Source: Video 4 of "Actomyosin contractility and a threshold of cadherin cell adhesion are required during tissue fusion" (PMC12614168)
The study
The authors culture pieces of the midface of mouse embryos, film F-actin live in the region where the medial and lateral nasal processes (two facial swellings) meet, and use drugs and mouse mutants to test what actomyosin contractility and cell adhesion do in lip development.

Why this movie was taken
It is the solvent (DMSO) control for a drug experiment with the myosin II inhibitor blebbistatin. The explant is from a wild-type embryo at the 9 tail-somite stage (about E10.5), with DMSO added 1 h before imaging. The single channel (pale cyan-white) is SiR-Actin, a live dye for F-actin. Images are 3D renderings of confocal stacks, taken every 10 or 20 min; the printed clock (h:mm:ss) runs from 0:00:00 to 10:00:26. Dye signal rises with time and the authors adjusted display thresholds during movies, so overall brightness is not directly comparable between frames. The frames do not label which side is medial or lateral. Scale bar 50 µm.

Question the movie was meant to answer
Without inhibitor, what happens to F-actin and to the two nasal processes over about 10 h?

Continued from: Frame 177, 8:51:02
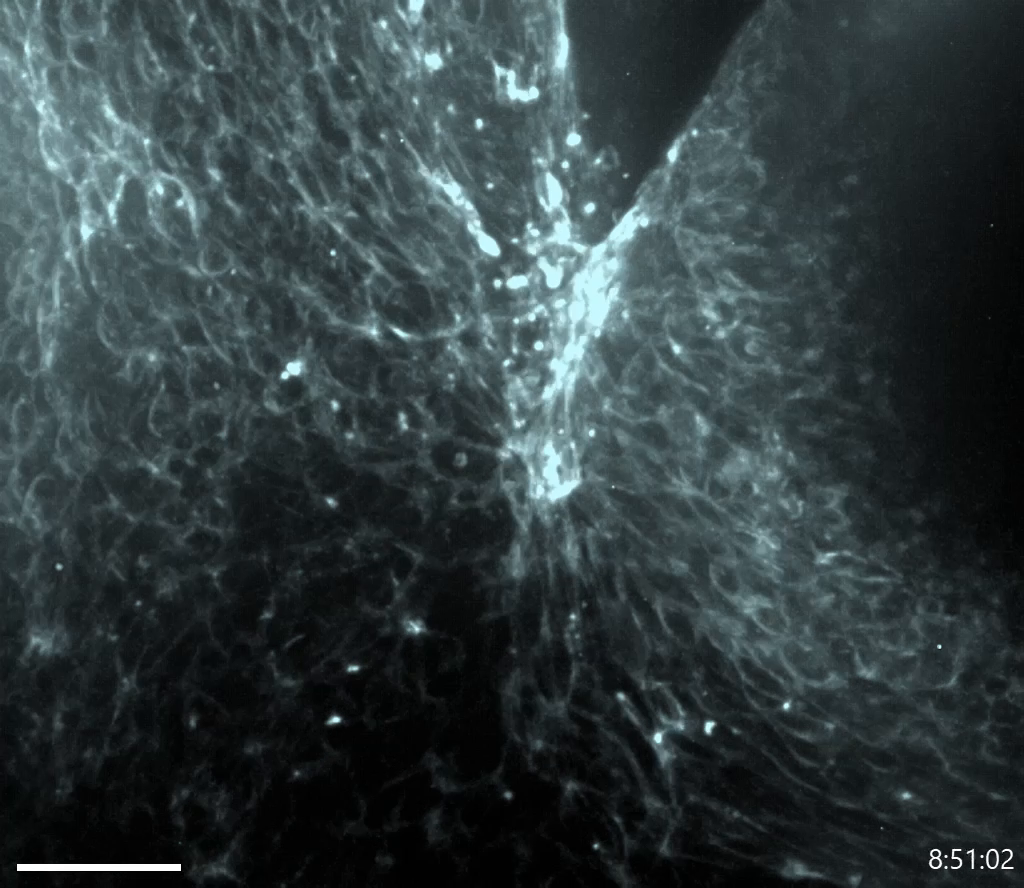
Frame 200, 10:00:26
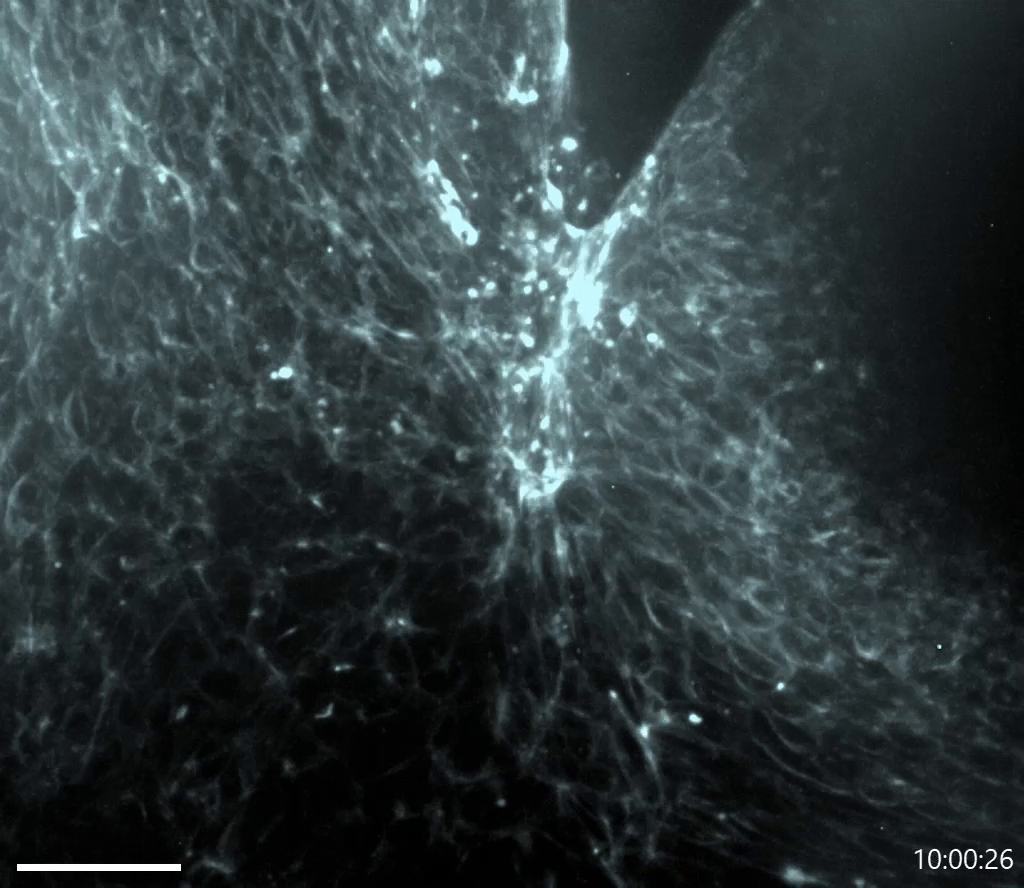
The processes are still closing, and the notch base now gives the clearest sign of zipping. It rises by about 5 µm while loose bodies beside it stay level or sink slightly and tissue beside the margins moves only 0–2 µm the same way, and a smooth actin arc replaces the sharp V by 9:48. New epithelial contact probably forms there. The opposing margin advances about 5 µm and its partner's margin stays put, narrowing the notch; deeper cells in both processes shift the same way by 3–5 µm, so drift contributes.

Along the seam, the wedge condenses into a knot near the notch, while its lower part opens into a ladder-like column around small foci. The foci beside it scatter, and intense bodies appear in the opposing process from about 9:15, probably dying cells or fragments. The linked bodies compact into a short rod, again favouring shrinkage over division.

Over 10 h, the uninhibited processes approach and remodel a persistent actin-rich seam without visibly completing fusion. Myosin dependence needs the blebbistatin comparison.

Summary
The medial and lateral nasal processes, mostly neural crest-derived mesenchyme under epithelium, must join to build the upper lip. From other work, their epithelia form a seam that is later removed, and myosin II pulling on junction-linked actin could draw them together. Here they already touch at 0:00, with actin concentrated beside the notch. By about 0:30 the strands join into a Y-shaped network, and by 2:00 one margin carries a straight cable. Tissue beside the two margins converges fairly steadily, by about 4–5 µm per hour; the multi-strand process supplies most of this until about 7:30, then the opposing margin does. By 4:52 the multi-strand process's cable has become a beaded column facing a thick wedge. Actin bridges the notch base by 6:11, and the column breaks into foci by 7:32. The bridge then thins, and by 10:00 a smooth arc lines a higher notch base. The notch angle falls only modestly and unevenly, from roughly 45–50° to about 40°. Seam-like actin remains, so fusion is not visibly complete.

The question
The movie answers partly. Without inhibitor, F-actin organizes into multicellular cables and a persistent, remodelling seam network while the processes approach (0:00, 2:00, 4:52 and 10:00). Zipping is likely but unproven: between 4:52 and 10:00 the base rises about 19 µm while tissue beside the margins rises about 8–11 µm, and the base moves from about 58 to 80 µm above the lower actin cluster, although seam stretching would also do this. Rising dye signal and changing thresholds prevent any claim that actin increases. Drift, tilting or growth could explain part of the approach. This control cannot show that myosin drives closure. In the companion blebbistatin explant, tissue flanking its notch converges by at most about 13 µm in 10 h, against 40–50 µm here; that fits a need for myosin, but it is one explant with a different geometry, so several of each are needed. In the secondary palate, blebbistatin likewise blocks seam convergence and cable formation [PMC4388528].

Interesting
1. The two margins remodel differently: one keeps a thick wedge while the other's cable breaks into foci (4:52–7:32). Tension or cell loss may differ between the processes. A second DMSO explant from the same study also has a smooth cable on one arm and clustered bodies on the other, so the asymmetry may be general, but two explants cannot establish that. Laser cuts on each side, with phospho-myosin staining and side-specific markers, would test it.

2. The lower actin cluster stays almost level from 4:52 to 10:00 while bodies below it rise, and filaments fan from it. It could be a tension anchor or the seam's deep end. Confidence is moderate for the behaviour and low for the meaning. Cutting the cluster and tracking labelled membranes would help.

3. Rounded foci scatter along the seam after 7:32, a foci-ringed gap about 8 µm wide closes between 8:11 and 8:33, and one elongated outline collapses into a compact rod by 10:00. Dying or extruded cells are probable, though migrating cells or dye-filled debris are possible; another explant, not given an inhibitor, keeps a similar compact elongated body for at least 5 h, so compaction need not mean rapid death. Live caspase and membrane reporters, with a caspase inhibitor, would separate these and show whether death aids closure.

